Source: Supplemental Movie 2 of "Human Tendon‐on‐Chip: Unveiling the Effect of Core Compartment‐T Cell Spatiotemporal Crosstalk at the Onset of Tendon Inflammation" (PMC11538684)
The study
The authors build a microfluidic model of human tendon. A central core chamber holds human tendon-derived cells in platelet lysate hydrogel with magnetically aligned microfibers; a side channel is lined with endothelial cells (EA.hy926). Jurkat T cells are added through this vascular channel.

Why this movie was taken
The on-screen label reads C2-ATc, the control in which the core received no IL-1β and the T cells had been activated with CD3/CD28 beads. T cells are green (Jurkat line expressing tGFP; a figure legend instead says green cell tracker). The view is a single dark fluorescence panel from an inverted epifluorescence microscope; tendon and endothelial cells are not labelled. Methods give one image every 15 min for 24 h; the label says "1 frame/second, Speed (8X)", so the time per movie frame is unsure. The label slides in at the start. No scale bar or clock is visible in the two frames seen, and which side the core lies on is not marked.

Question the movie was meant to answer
Where are activated T cells over time in a chip without inflammatory treatment, and do their positions change?

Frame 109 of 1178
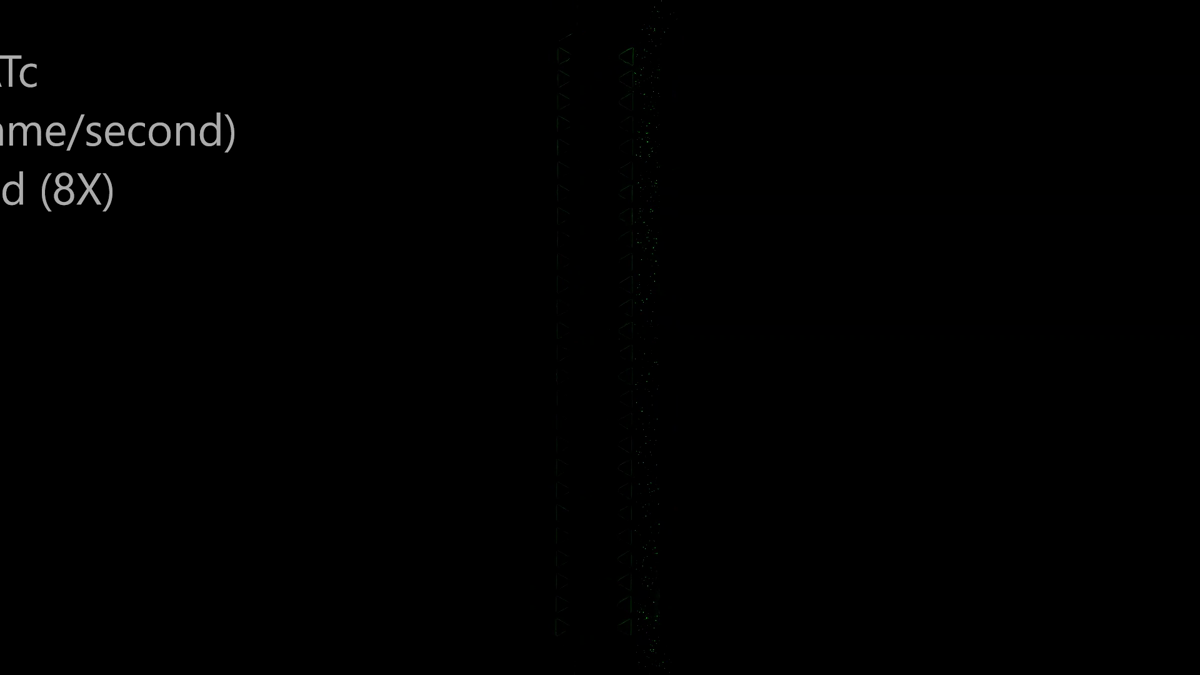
Activated T cells in this chip sit in a vascular channel lined by EA.hy926 endothelium, facing a core where human tendon-derived cells live in a hydrogel with aligned microfibers. In the body, T cells leave vessels when inflamed tissue releases chemokines and its endothelium displays adhesion molecules such as ICAM-1 and VCAM-1; the T cells roll, arrest through integrins, then squeeze through the lining. IL-1β is a classic trigger of both signals, and here the core received none. CD3/CD28 beads have instead stimulated the Jurkat cells through their receptor and co-receptor, which generally raises integrin adhesiveness and cytokine output. The test is therefore whether T cell activation alone, without an inflamed core, is enough to move these cells out of the channel.

At this point the T cells are confined mostly to one narrow lane: small fluorescent points are scattered along its length, just outside one of two rows of faint triangular outlines, probably the pillars that hold the gel. The strip between the rows, probably the core, is almost free of points, so there is little sign of infiltration yet. The tendon and endothelial cells are unlabelled, so their state and the barrier's integrity cannot be judged, and a single frame cannot separate adherent T cells from settled ones.

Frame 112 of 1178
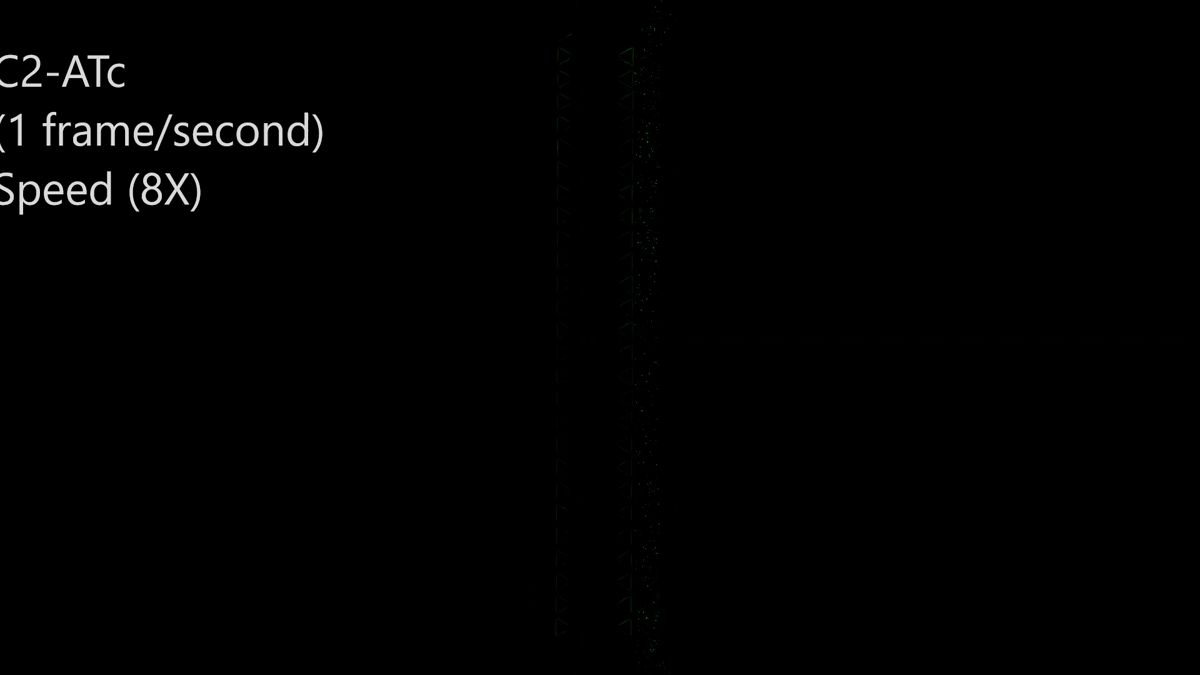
The activated T cells did not visibly change position: the same scatter of fluorescent points lies along the vascular lane, and the strip between the two pillar rows, probably the core, remains almost free of them. Only the sliding label differs.

This stillness says little about whether the cells have adhered. The picture is renewed about every four movie frames, so these two frames are at most one acquisition apart. Firmly arrested T cells, cells resting on the channel floor and slowly crawling cells could all look much the same over so short a step. The interval therefore neither supports nor weakens the idea that bead activation alone can drive T cells out of the channel; that needs points that cross the pillar row and stay across it in later frames.

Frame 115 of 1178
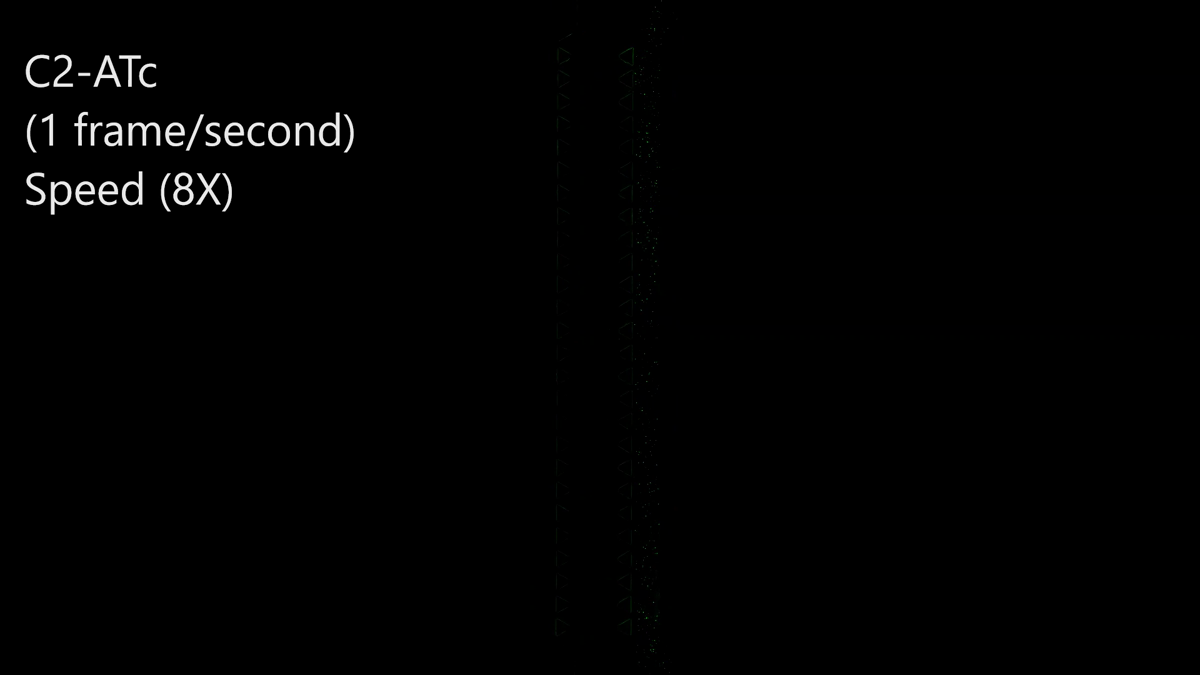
The activated T cells again held their places: the same points lie scattered along the vascular lane beside the pillar row, none has visibly crossed it, and the probable core strip remains nearly empty. Only the label moved.

The sampled frames now cover one or two new acquisitions since the start, so the cells have really stayed put between images and are not being carried along by fluid. That would fit integrin-mediated arrest, but cells settled loosely on the channel floor would also stay still. The sequence gives a stable starting distribution, with T cells spread along most of the channel's length rather than gathered at one stretch of the barrier. That spread probably reflects how they were loaded and settled rather than attraction to a local source, though a chemokine signal coming evenly from the whole core could look similar. Any later shift toward the pillars, or a gain of points beyond them, can be judged against this pattern.

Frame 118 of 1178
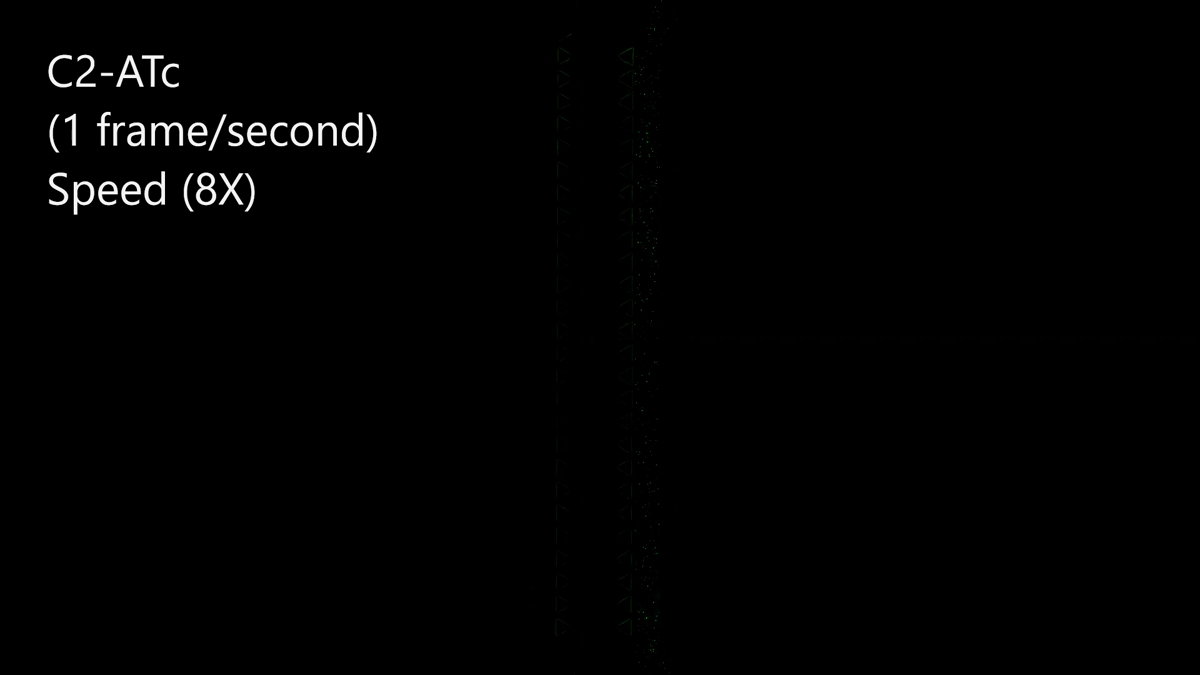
The activated T cells show no visible change: they keep the same scatter along the vascular lane, and no new points appear beyond the pillar row in the probable core strip. The only movement is in the label.

The sampled frames span nine movie frames, about two acquisitions, so this stillness is beginning to say something about the cells. Jurkat cells scored as motile in other chambers average at least 1 µm/min [PMC7231302], so crawling cells could shift by a cell diameter or more within a true 15-min interval. None does so visibly here, which points to cells that are arrested or poorly motile, although the real interval between images is uncertain. Whether bead activation alone can drive exit without IL-1β in the core remains unanswered over so short a time.

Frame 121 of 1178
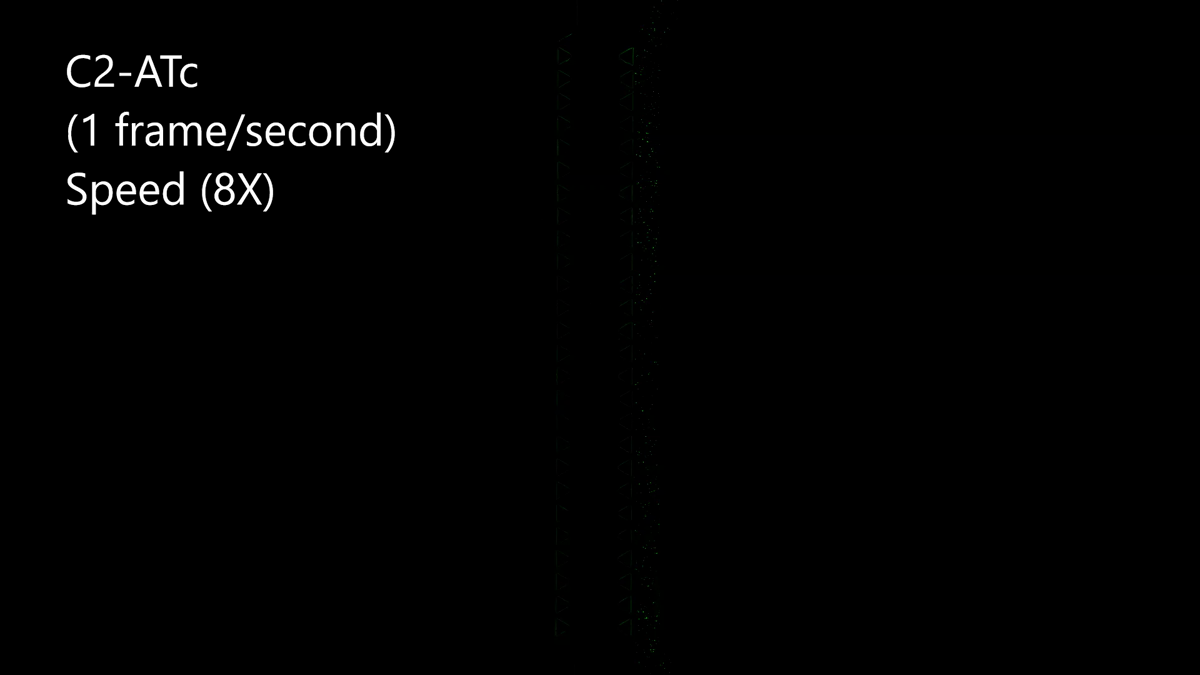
The activated T cells are still in the vascular lane with no visible net movement. The brighter clusters near both ends and along the middle stretch keep their places beside the pillar row, and the probable core strip gains no clear points. Slight changes in the faintest signals are no larger than compression flicker, so they do not show cells arriving or leaving.

The sampled frames now span about three acquisitions, and more than nine in ten of the cells lie where they were at the start. That is real retention over this short stretch, whatever the exact interval. It fits T cells arrested on the endothelium or poorly motile Jurkat cells resting in the channel, and fluorescence of the T cells alone cannot tell these apart. Exit without IL-1β in the core remains unobserved.

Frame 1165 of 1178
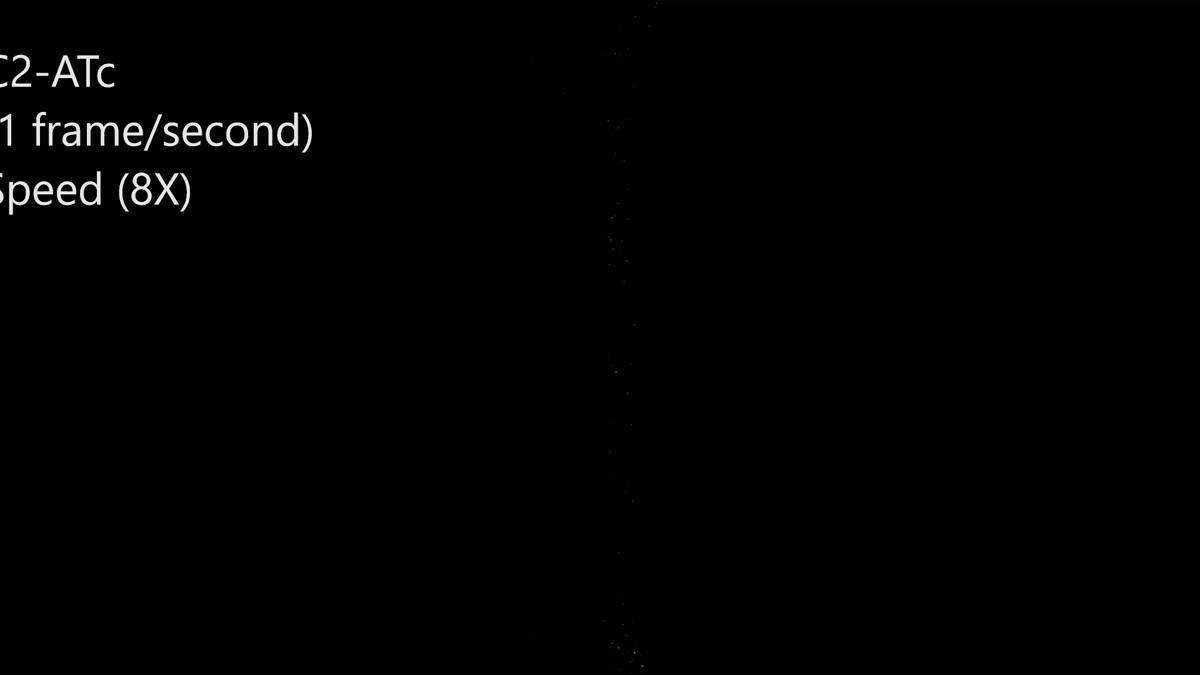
The activated T cells remain confined to the vascular lane while fewer and fewer of them stay detectable. Their band now lies elsewhere in the field because the whole chip moved: near frames 755 and 1037 both pillar rows jump together with the cells. The pillars are faint but still traceable at the end, and relative to them the cells keep the same spread across the lane. There is therefore no sign of a collective approach to the barrier or of invasion along the core's edge.

Detected lane cells fall from about 140 to about 105 before the first jump, to about 75 soon after it, and to about 40 by frame 1165. Before that jump, many cells hold nearly the same place for long stretches. Across it, many can no longer be matched, so handling of the chip probably dislodged weakly held cells, although a pause in imaging would also hide crawling. The brightest survivors stay about as bright as the early cells, so uniform bleaching is a poor explanation. Detachment fits, as does Fas-mediated activation-induced death, which is known for repeatedly stimulated T cells [PMC3090738], but defocus is not excluded and no death marker is present.

A few faint points appear in the probable core between about frames 530 and 590. One brightens and then stays fixed relative to the pillars, with no visible path from the lane. It could be a rare T cell coming into focus or debris, and does not establish crossing.

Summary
Circulating T cells normally leave a vessel when inflamed tissue supplies chemokines and endothelial adhesion molecules. Here, CD3/CD28 beads activated the Jurkat cells, but the core received no IL-1β, so the chip tests whether T cell activation is enough. In frames 109–121, the T cells occupied a lane just outside one pillar row, probably the vascular channel, spread along its length. The strip between the pillar rows, probably the core, held no clear cells. These frames span about three acquisitions, and nearly all cells kept their places.

The T cells then stayed in that lane to the end, while detectable lane cells fell from about 140 to about 40. The band's changed position in the field comes from two jumps of the whole chip, near frames 755 and 1037, which carry the pillars along. The picture is renewed about every four movie frames, giving roughly 290 images after the title: about three days if they are 15 min apart, or about 5 min apart if they span 24 h. No clock decides. The endothelium and tendon cells were unlabelled.

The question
The movie answers this fairly directly. Activated T cells sit in the probable vascular lane at the start and at the end, with the same spread across it relative to the near pillar row. Individual cells shift a little within the lane, and many cannot be followed across the first chip jump, but there is no net displacement toward the core. A few faint points appear in the core from about frame 530–590; none was seen to cross the barrier. The safest reading is retention without appreciable infiltration when the core is not inflamed.

In the companion movies labelled C1-Tc and Inf-ATc, the band jumps at the same two moments, so handling or repositioning shared by the chips is the likely cause. Their T cells also remain mainly in the lane at this magnification, so these views alone do not show that IL-1β drives bulk entry.

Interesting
Far fewer T cells are detectable late. Lane counts fall by about 70% here, about 25% in C1-Tc and about 15% in Inf-ATc on the same playback schedule. The brightest survivors do not dim, so uniform bleaching is unlikely to explain the loss. Activation without a partner signal from inflamed endothelium could leave cells weakly held or prone to activation-induced death, but defocus and display scaling could differ between chips, and each movie shows a single chip. I am confident of the fall in detected cells, not of its cause. A death dye, counts of cells in the outflow and fixed exposure with a stable reference would separate these.

The first chip jump coincides with a sharp loss of detected cells and a rearrangement of those left. Weakly attached cells may have been washed away during handling, or crawling may have gone unseen during a pause. Confidence is moderate that the arrangement changed, low for the cause. Time stamps and an adhesion test under controlled flow would help.

One point in the core brightens and then stays fixed relative to the pillars. It could be a T cell that leaked in during loading and came into focus, a rare migrant, or debris. Confidence is low. Confocal imaging for T cell markers and a dextran permeability test would help.

